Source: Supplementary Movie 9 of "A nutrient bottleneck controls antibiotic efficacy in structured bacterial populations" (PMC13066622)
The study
The authors immobilise stationary-phase Escherichia coli in transparent granular hydrogel, let nutrient and antibiotic diffuse in from a cell-free reservoir, and follow the cells by confocal microscopy at 37 °C.

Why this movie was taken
It tests a concentrated population (10^9 CFU/mL, ten times the usual density) with a fairly low fosfomycin dose (64 µg/mL in the reservoir; other movies use up to 2048) and 2.2 mM glucose. The reservoir is at the left (black at the start) and the cells are to its right. Green is GFP made by the cells, reporting live cells with intact membranes; magenta is propidium iodide, a dead-cell indicator. Three biological replicates are stacked as three rows. The matching figure uses maximum projections of slices 100 µm apart through 3.5 mm depth; its dim vertical stripes are image-stitching artefacts. The printed clock runs from 00:40 to 24:00 h, about 40 min per frame. Scale bars 1 mm.

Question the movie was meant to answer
How do the live and dead cell signals change over time and with distance from the reservoir under this treatment, and do the replicates agree?

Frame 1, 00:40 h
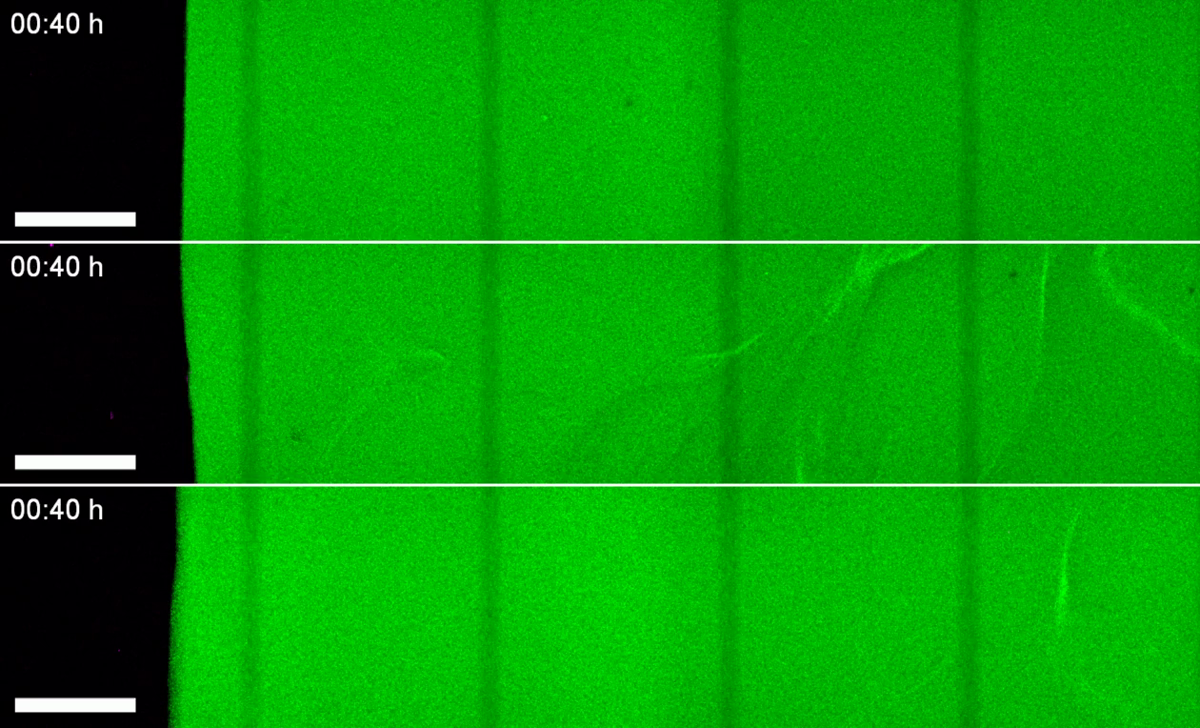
Stationary-phase *E. coli* are held in place in a transparent granular gel and have little nutrient until glucose and fosfomycin diffuse in from the cell-free reservoir. Fosfomycin enters through sugar-phosphate and glycerol-phosphate transporters and inactivates MurA, blocking the first committed step of peptidoglycan synthesis. A resting cell makes little new wall and should tolerate this, whereas a cell that resumes growth on glucose should weaken its wall and lyse. Feeding and killing are therefore probably coupled. At 10^9 CFU/mL, the cells nearest the reservoir may consume most of the 2.2 mM glucose, leaving deeper cells starved and protected even if the drug reaches them. The movie tests whether death stays near the source or spreads inward.

At 40 min the population is still intact: GFP is nearly even from the gel edge to the far side in all three replicates, and propidium iodide, which enters only cells with breached membranes, is essentially absent among them. Small molecules can diffuse roughly a millimetre in this time, so the outermost cells have probably met both solutes, but have not yet visibly responded. The brighter strands in the second and third replicates are probably cells concentrated along seams in the packed gel, rather than local growth.

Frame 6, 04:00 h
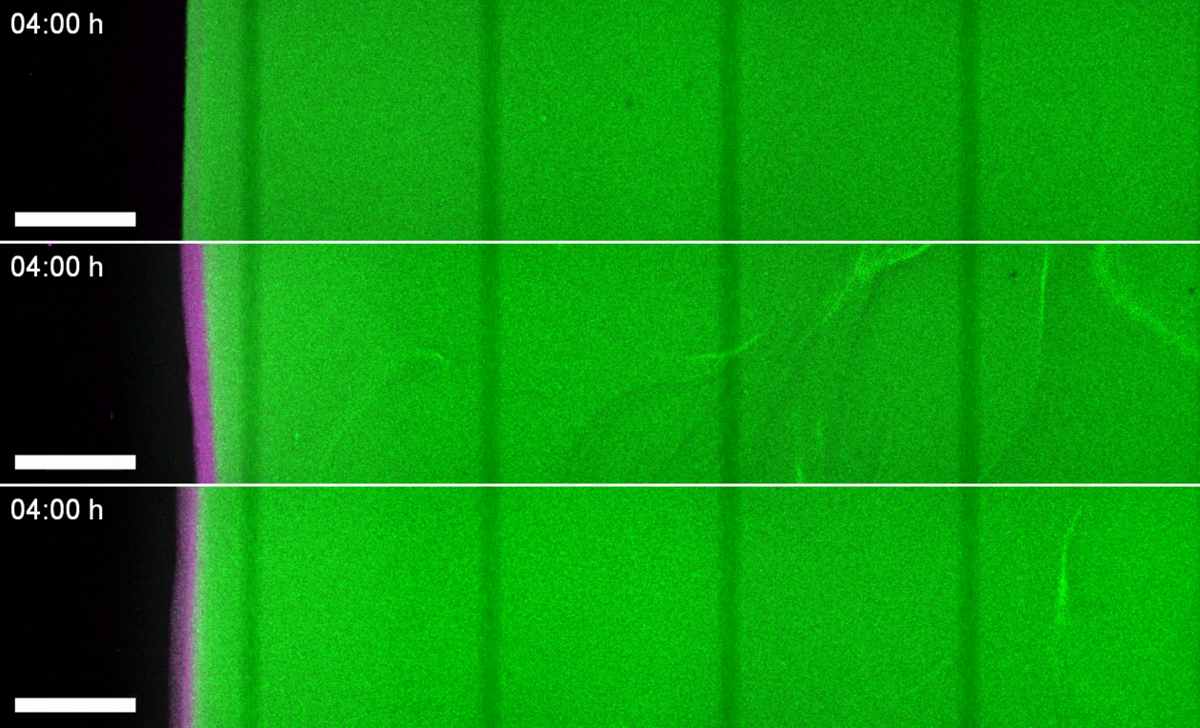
The outermost cells are now dying, first gradually and then abruptly. From about 02:00 h, weak propidium iodide signal joins GFP along the gel edge, so either a minority of cells there are breached or many take up a little dye. In the second replicate, a rim about 0.15–0.2 mm deep then loses most of its GFP between 02:40 and 04:00 h and becomes strongly propidium iodide-positive. The third follows slightly later with a more graded rim, whereas the first still shows only the mixed signal, so the replicates agree on place but not timing.

The delay fits cells leaving stationary phase on glucose, then failing to build wall with MurA blocked. Lysis would release GFP while leaving DNA for the dye to bind, and the faint haze in the reservoir beside the dead rims may be escaped contents. Deeper cells keep their GFP, consistent with glucose being consumed near the edge, although a lower drug dose there remains possible.

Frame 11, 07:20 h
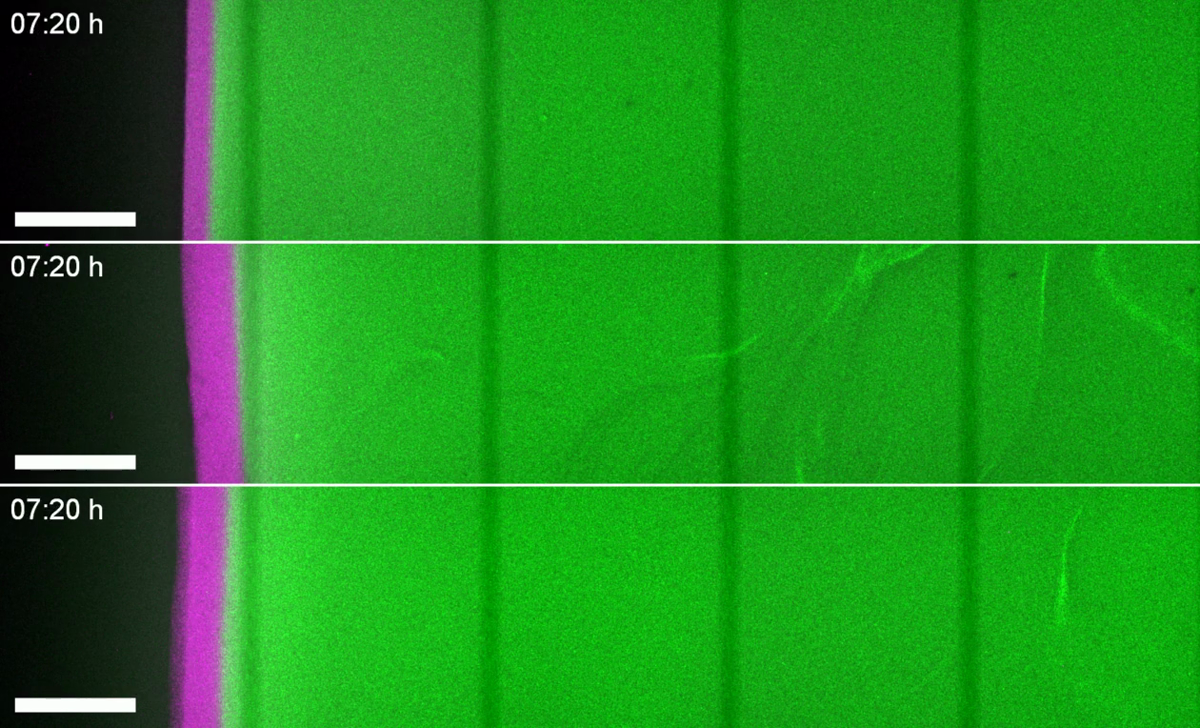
Death is now advancing inward layer by layer. In the second and third replicates, the cells that have lost GFP and taken up propidium iodide form a zone that widens from under 0.2 mm to about 0.4 mm, roughly 0.07 mm/h. In the first, a band of edge cells gains propidium iodide and loses GFP almost together between 04:40 and 06:40 h, reaching about 0.2 mm by 07:20 h. This replicate lags by about 2–3 h, but follows the same sequence.

Small molecules could diffuse millimetres in this time, so diffusion alone does not set the pace. Dead cells probably stop consuming glucose, letting it reach the next layer, where cells wake and lyse under MurA inhibition. Slow build-up of drug to a killing dose remains possible. Cells just beyond the front show both signals, as the rim did before dying. Haze now fills the reservoir in all replicates, appearing in the first only as its rim dies, which strengthens the case for escaped GFP. Deeper cells remain GFP-positive.

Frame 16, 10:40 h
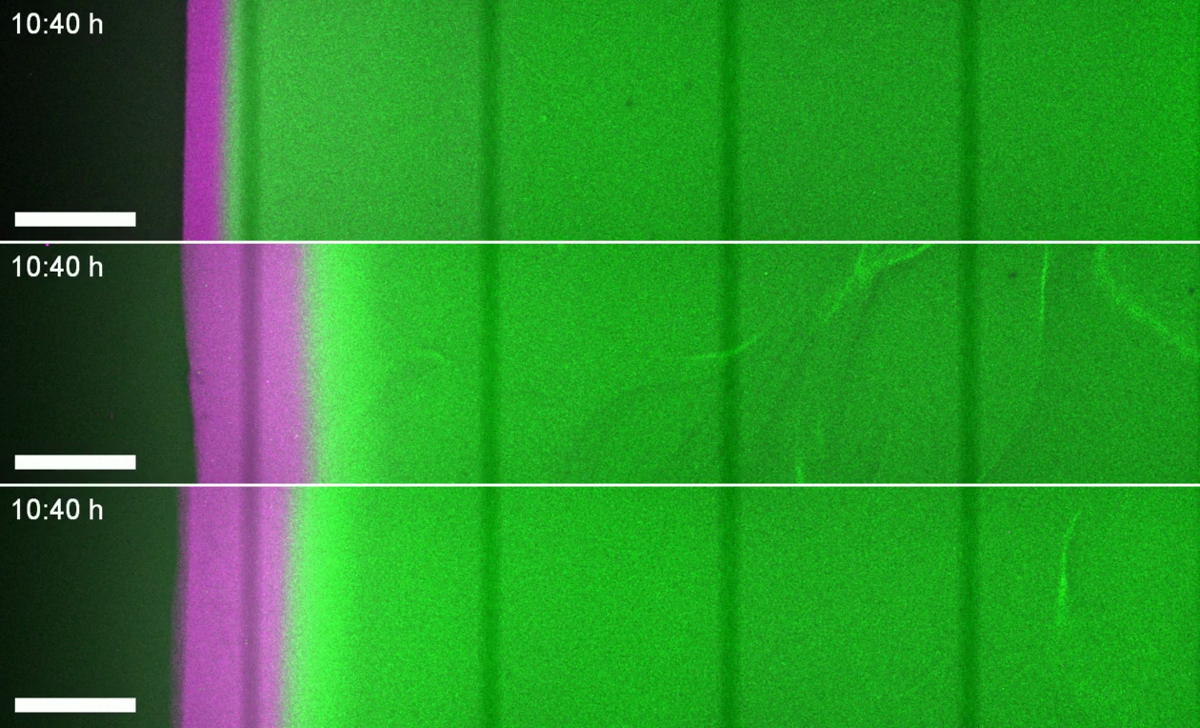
Cells ahead of the death front are now apparently waking before they die. In the second and third replicates, a GFP-bright band about 0.5 mm wide, only hinted at since about 04:00, builds up strongly beyond the front from about 08:40, outshining deeper cells. This probably reflects renewed GFP synthesis and growth as glucose arrives, just when MurA inhibition becomes lethal.

The front follows through this band: the propidium iodide-positive zone widens from 0.4 to about 0.9–1.0 mm, fastest after 10:00 h. A front set by diffusion from the reservoir alone should slow with distance, so the acceleration favours glucose being freed as its consumers die, perhaps supplemented by nutrients from lysed cells. GFP rising within the dead zone and reservoir fits leakage from dying cells.

The first replicate gains only about 0.1 mm, reaching roughly 0.3 mm, without a comparable bright band. Its GFP loss therefore spreads more slowly as well as starting later. Deeper cells remain GFP-positive throughout.

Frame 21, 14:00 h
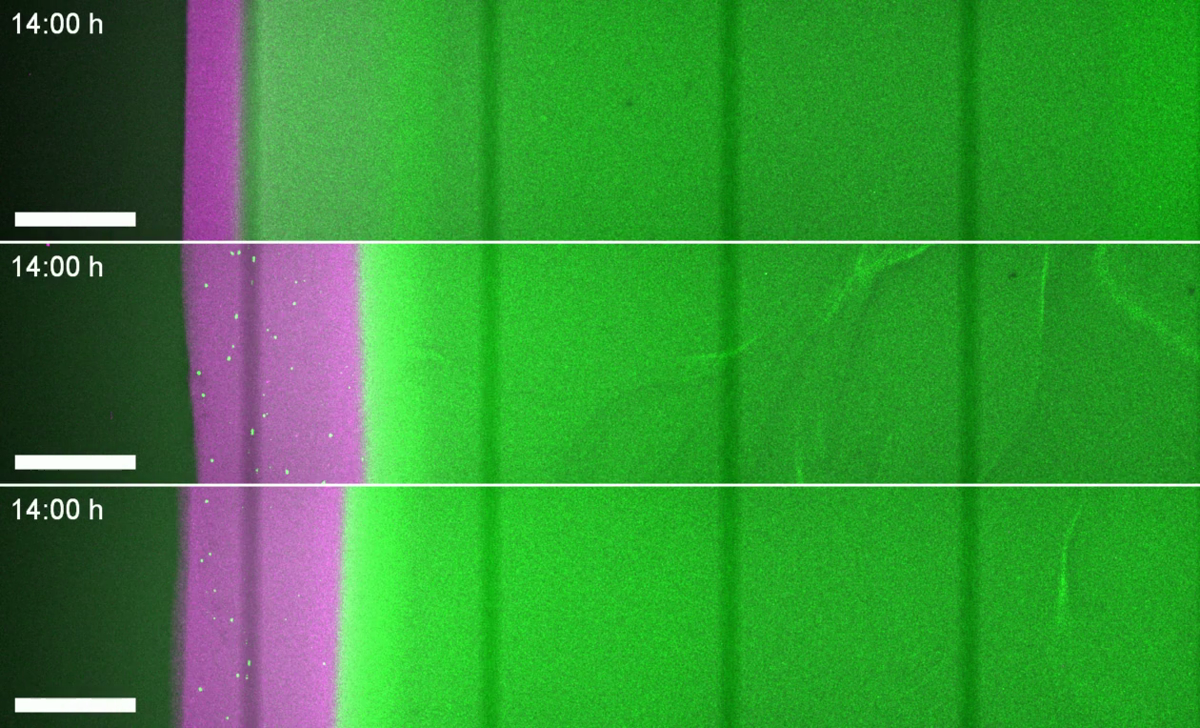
Rare survivors are now growing inside the killed zone. In the second and third replicates, isolated GFP-bright points appear among the dead cells from about 11:20–12:00 h and brighten and enlarge in place, as expected of microcolonies held by the gel. They lie mostly within 0.9 mm of the reservoir, where the sensitive competitors died first and glucose should now be plentiful. Growth on the drug side of the front suggests pre-existing fosfomycin-resistant mutants, most often impaired in drug uptake in other *E. coli* work [PMC7607045], though recovering tolerant cells remain possible. A dense population would contain more such variants.

The death front sharpens and advances to about 1.4 mm in these replicates, with the GFP-bright band moving ahead of it. After the surge around 10:40 its pace settles near 0.12–0.13 mm/h, which still fits sequential waking and killing.

The first replicate's front gains only about 0.15 mm, without visible colonies, but mixed GFP and propidium iodide signal strengthens ahead of it, to roughly 1.6 mm from the edge, suggesting widespread early damage. From about 12:40 a modest GFP-bright band forms just beyond this mixed region, so waking cells probably lead the damage here too.

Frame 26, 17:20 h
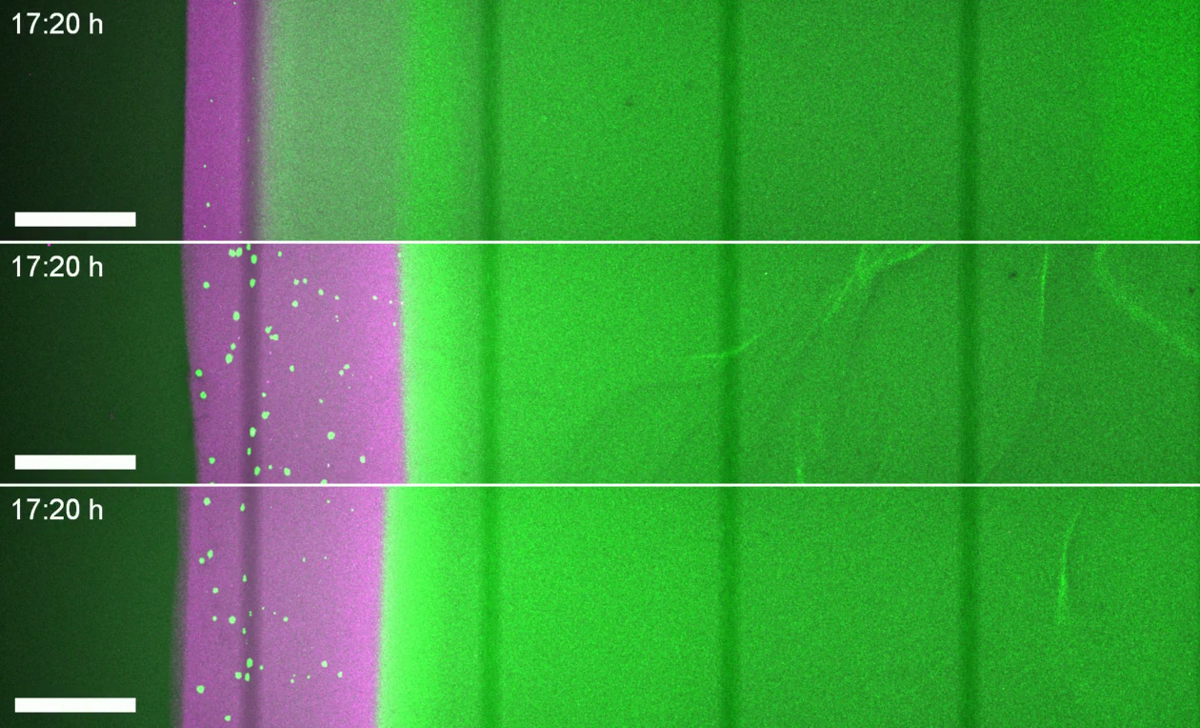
Survivors are now sustaining growth where their neighbours died. In the second and third replicates, the GFP-bright points enlarge steadily in place, and new ones appear progressively closer to the death front. The largest generally lie toward the reservoir, as expected if glucose was freed there first, although small colonies among GFP-bright living cells would be hard to see. Hours of expansion with no visible collapse favour heritable resistance over tolerance, though only regrowth under drug would prove it.

The front advances another 0.3–0.35 mm, to about 1.7–1.8 mm, slowing modestly to about 0.1 mm/h. Greater distance from the source may explain this, perhaps with colonies now intercepting glucose. Propidium iodide signal is strongest just behind the front and weaker in older dead layers, probably because DNA in the remains degrades or disperses.

The first replicate now joins the pattern: a few small colonies emerge in its narrow dead zone from about 15:20 h, and the GFP-bright band beyond its mixed-signal region strengthens. Its dead zone gains only about 0.15 mm, reaching about 0.6 mm, while the mixed region extends to about 1.8 mm. Only in this replicate, its deepest cells, beyond about 7.7 mm, also become brighter in GFP than those in mid-field and take up less propidium iodide. This may reflect oxygen or nutrient entering from the opposite side, but nothing here reports it.

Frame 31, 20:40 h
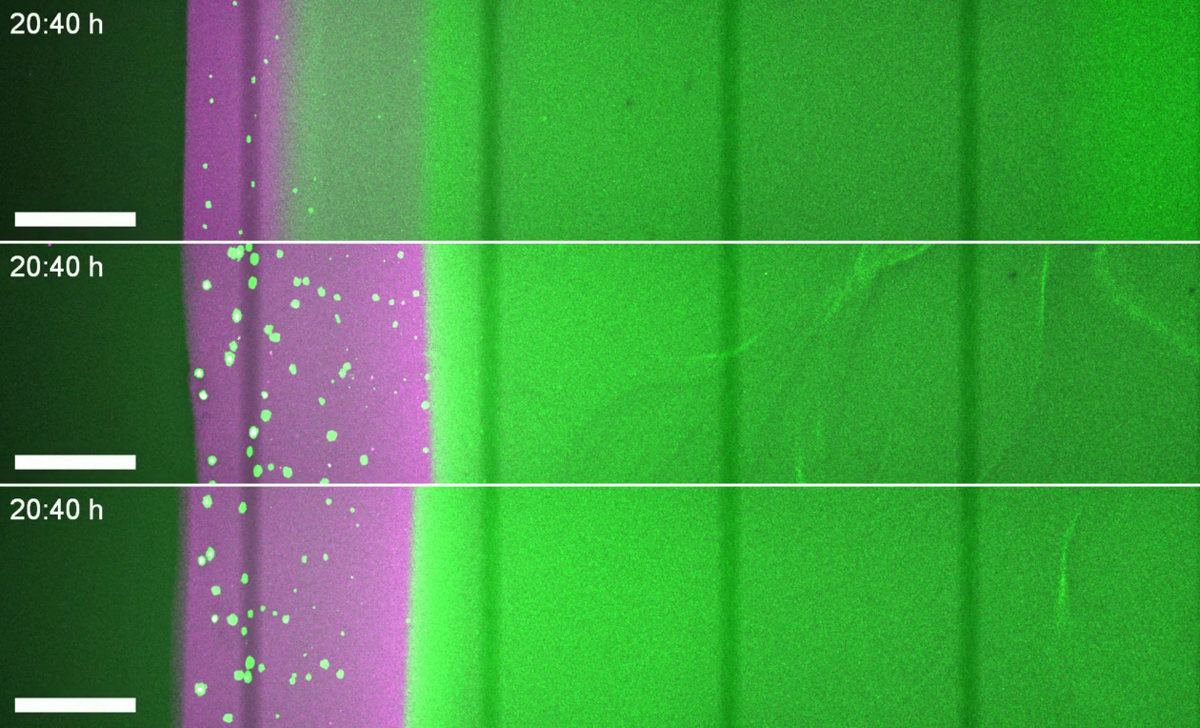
The killing wave is slowing in the second and third replicates while resistant-like survivors keep expanding behind it. The front advances only 0.2–0.25 mm, or about 0.07 mm/h, to about 1.9–2.0 mm. The most GFP-bright crest narrows as death moves into it, from about 0.45 to 0.37 mm in the second replicate, yet it stays almost as bright, and cells 3–4 mm in keep brightening. Deeper cells therefore still seem to be waking or making GFP; what slows is killing relative to that response. Growing colonies may intercept glucose, or the reservoir's supply may be running down, so that cells beyond the front get too little to build wall fast and die.

Existing colonies roughly double in projected area or more. Some emerge from the crest already sizeable, and in the second replicate faint points appear about 0.3 mm ahead of the front, so survivors can grow before their neighbours die, as resistant cells fed by the same glucose would. Several colonies, mostly near the reservoir, now combine GFP with propidium iodide signal, hinting at dead cells within them, although dead neighbours overlapping in projection could contribute.

The first replicate's fully killed zone widens from about 0.6 to 0.8 mm, and colonies also emerge in its mixed-signal region. That region reaches the same depth as the other two fronts, about 2.0 mm, so damage spreads similarly there and only GFP loss lags.

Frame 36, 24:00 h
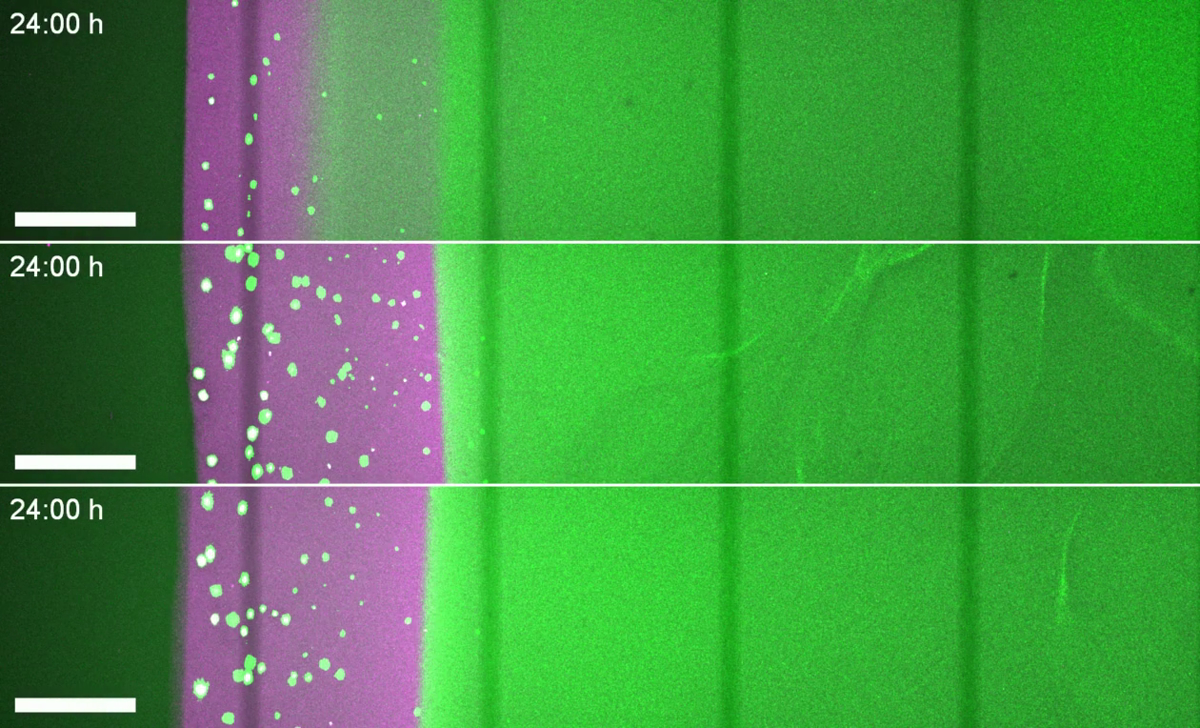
The killing wave is nearly stalling: the front in the second and third replicates gains only 0.1–0.15 mm, about 0.03–0.04 mm/h, to end near 2.1 mm. The brightest GFP crest ahead of it narrows and, in the second replicate, dims slightly, while cells 3–4 mm in have levelled off well above their starting GFP. Waking is therefore probably no longer spreading, yet cells that made new GFP are not dying. Cells farther in remain GFP-positive, probably spared by too little glucose. Insufficient drug is less likely, because in the companion movies a source of only 16 µg/mL with the same glucose kills a ten-fold sparser population throughout an equally deep field.

Colonies keep growing, more slowly in the second and third replicates, where projected area rises about 1.5-fold to a typical diameter near 0.11 mm; in the first it still doubles. More of them develop propidium iodide-positive centres with GFP-rich rims, strongest near the reservoir but reaching beyond 1 mm. Similarly large, GFP-bright colonies lack it, which argues against bleed-through and makes dead cells within the colonies likelier. Crowded cores may be starving while their edges grow, although some small colonies are positive too, so size alone does not explain it.

The first replicate's killed zone reaches about 1.0 mm and its mixed-signal region about 2.1 mm. Its GFP-brighter far side has widened toward the reservoir, to about 7.1 mm from the edge. The replicates therefore agree on the depth of damage, but not on GFP loss or colony number.

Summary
Stationary-phase *E. coli* probably tolerate fosfomycin until glucose wakes them, because blocking MurA kills mainly cells that are building wall. At 00:40 the population is intact. By 04:00 the second replicate's outermost cells have lost GFP and taken up propidium iodide, and by 07:20 all three replicates have a dead rim 0.2–0.4 mm deep.

In the second and third replicates, cells ahead of the front brighten in GFP, probably as they resume synthesis, and then die. The front surges around 10:40, reaches about 1.4 mm at 14:00, 1.7–1.8 mm at 17:20 and 2.1 mm at 24:00, nearly stalling. Dying consumers probably release glucose to the next layer. GFP also rises more gently 3–5 mm in, and those cells survive, so brightening does not always lead to death. Too little glucose probably spares deeper cells. Companion movies support this: without glucose even 2048 µg/mL does not kill, with 0.22 mM glucose it kills only about 0.5 mm of an equally dense population, and 16 µg/mL with 2.2 mM glucose kills ten-fold sparser cells across the field.

From about 11:20–12:00, rare survivors form colonies, earliest within 0.9 mm of the reservoir and later even ahead of the front, as expected of resistant variants. The first replicate loses GFP more slowly and shows colonies only from about 15:20.

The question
Death starts at the reservoir and spreads inward, reaching about 2 mm by 24:00, while GFP persists to the far side of the field, more than 8 mm in. GFP also rises ahead of the front, most in a crest about 0.5 mm wide, and returns as colonies behind it.

The replicates agree on the order of events and the final depth of damage. The first differs: its GFP-negative zone reaches only about 1.0 mm, with mixed signal to about 2.1 mm, its colonies are fewer and later, and GFP also rises at its far side, beyond about 7 mm. The movie answers the spatial question clearly (07:20, 14:00, 24:00) and replicate agreement only partly (14:00 and 17:20 differ most). Alone, it does not show that glucose sets the front or that the colonies are resistant.

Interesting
First, colonies expand within the killed zone. They are probably heritable resistant mutants (moderately sure): in the second and third replicates about 30–45 colonies lie in the first 2.1 mm, against 3–5 in the ten-fold sparser population at the same dose. Recovering tolerant cells could look similar. Measuring the colonies' fosfomycin MIC and sequencing *glpT*, *uhpT* and their regulators would decide. Propidium iodide-rich centres may mean starving cores (low confidence). Size-matched colonies without them make channel bleed-through unlikely; optical sections would exclude overlap.

Second, a GFP-bright band precedes death. I read it as waking cells (fairly sure of the band, moderately of its cause). Glucose without drug, plus a growth reporter, would separate waking from drug stress. Varying glucose at this density and dose would test what limits the front to about 2 mm.

Third, the first replicate's cells show propidium iodide with retained GFP for many hours. In the sparser population at the same dose this state precedes GFP loss across the field, so it is probably an early stage of death, slowed here. It could mean mixed live and dead cells, or leaky cells that have not lysed; single-cell imaging, with regrowth after drug removal, would distinguish them.

